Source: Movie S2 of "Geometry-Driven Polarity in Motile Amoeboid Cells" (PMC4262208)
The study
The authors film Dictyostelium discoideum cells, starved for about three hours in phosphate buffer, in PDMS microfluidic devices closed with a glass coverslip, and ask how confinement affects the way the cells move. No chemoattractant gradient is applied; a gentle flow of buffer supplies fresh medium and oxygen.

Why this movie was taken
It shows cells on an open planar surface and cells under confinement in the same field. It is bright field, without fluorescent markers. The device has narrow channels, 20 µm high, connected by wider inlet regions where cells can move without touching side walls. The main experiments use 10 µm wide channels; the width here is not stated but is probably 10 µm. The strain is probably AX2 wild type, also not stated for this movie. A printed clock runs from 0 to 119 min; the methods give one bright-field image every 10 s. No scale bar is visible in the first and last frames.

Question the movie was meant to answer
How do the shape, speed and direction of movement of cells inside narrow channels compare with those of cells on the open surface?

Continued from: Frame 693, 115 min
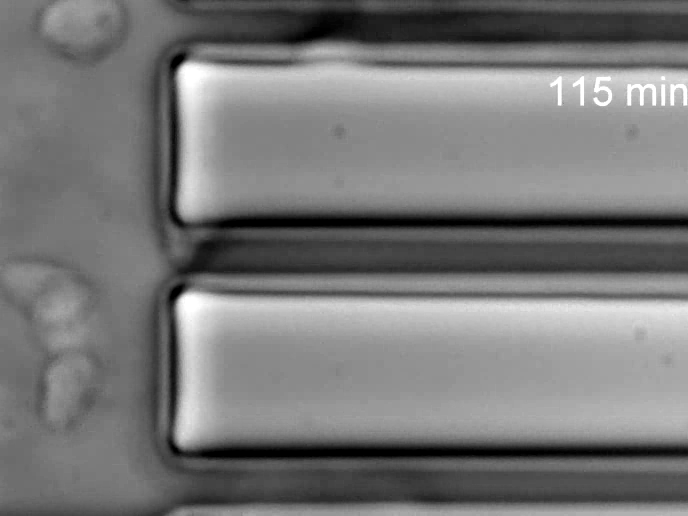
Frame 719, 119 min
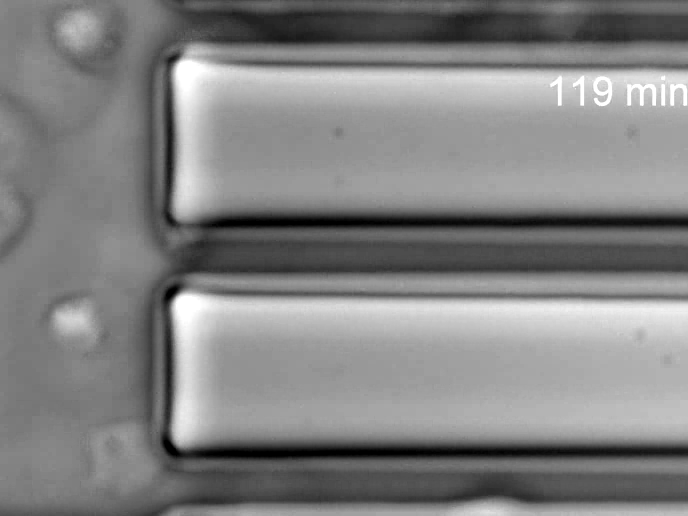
Wall-bound cells keep travelling in opposite directions as the movie ends, so confinement fixes their axis but not a shared heading. In the lowest channel, a dome moves inward by about 20 µm (if the channel is 10 µm wide), at roughly 5 µm/min. The upper-channel dome flattens against its wall and continues outward at roughly 7 µm/min, reaching the corner by about 118 min. The corner cell at the middle mouth stays anchored.

The inlet "pair" of my last notes now resolves into three cells, which separate by about 116 min, so their contact was loose. One flat cell has almost left the field. Another bends, stretches sideways until 118 min, then draws in its rear within a minute beside the lowest channel's mouth, consistent with myosin II contraction behind a winning front. Open cells can therefore make directed moves, here about 20 µm. The blurred third cell and the compact cell round up with little net shift, probably holding less surface. No stream has formed.

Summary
Starved Dictyostelium amoebae crawl by pushing out actin-rich fronts and drawing in the rear, probably with myosin II. Without an imposed gradient, open-surface cells mostly ruffled, rounded up and respread for small net shifts, although a few moved about 20 µm in one direction (distances assume 10 µm wide channels). Channel cells moved along the channel axis, often at 3–7 µm/min, in two forms: low domes on a side wall, and flat cells spanning the lumen. Both forms included long, unreversed runs: a flat cell outward through the upper channel (0–14 min, about 90 µm), a wall dome inward in the middle channel (0–18 min, about 100 µm), a flat cell inward from the upper mouth (28–47 min, over 100 µm) and another in the lowest channel (71–100 min). Others reversed (about 23 min in the middle channel, repeatedly in the lowest), stalled (100–108 min) or turned after meeting head-on (about 70 min). One middle-channel cell probably detached and was lost at 114 min. Cells headed opposite ways to the end. Contacts were loose, and no stream formed by 119 min.

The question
Direction differs most clearly: channel cells keep to one axis but choose either heading and can reverse (0–31, 47–66 and 109–119 min). Three followed open cells covered about 2–3 µm per minute of path but only 4–7 µm net in a typical 5 min. The flat cell in the lowest channel covered 4–5 µm/min and kept over 90% of its path as net advance for 26 min, about 117 µm. Persistence therefore differs more than speed. Channels do not guarantee it: the lowest-channel wall cell shuttled at 3–4 µm/min for its first 28 min with little net gain. Shape differs too: domes line the walls, flat cells span the lumen (103 min), and open cells are ragged, round or elongated, though a dome on a blunt wall end shows that one wall is enough. Few cells, no confirmed scale, cells at different heights and late defocus limit this. Two more hours of starvation could itself raise persistence, since cells are more persistent at 5 h than at 3 h (PMC2920832), but long runs were already under way in the first minutes.

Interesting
1. Channel cells reverse without visibly turning around, alone (about 23 min) or after head-on contact (about 70 min), while other pairs pass each other (about 4 min). The rear may become a new actin front when the old one fails or is blocked. Another movie of this study also shows one channel cell passing a neighbour and a later one turning back from it. The reversals are fairly certain, the mechanism is not. Image LimE-GFP and GFP-myosin II together through many encounters.

2. Cells exchange surfaces: one crossed from one side wall to the other as a ball (58–65 min), one peeled off a wall into a flat cell and reversed its heading (81–86 min), and a lumen-spanning cell became a wall dome, then rounded up (108–114 min). Contraction may release one adhesion before another forms. The shape changes are clear; which surface is gripped is uncertain. Use confocal z-stacks, interference reflection and talin mutants.

3. A cell stayed at the middle channel's mouth corner from about 57 to 119 min while neighbours came and went, although overlaps near 80 and 90 min leave its identity slightly open. Curved corners may hold cells, or this cell may simply be less motile; the curvature effect is a guess from one cell. Measure dwell times at corners of varied radius.

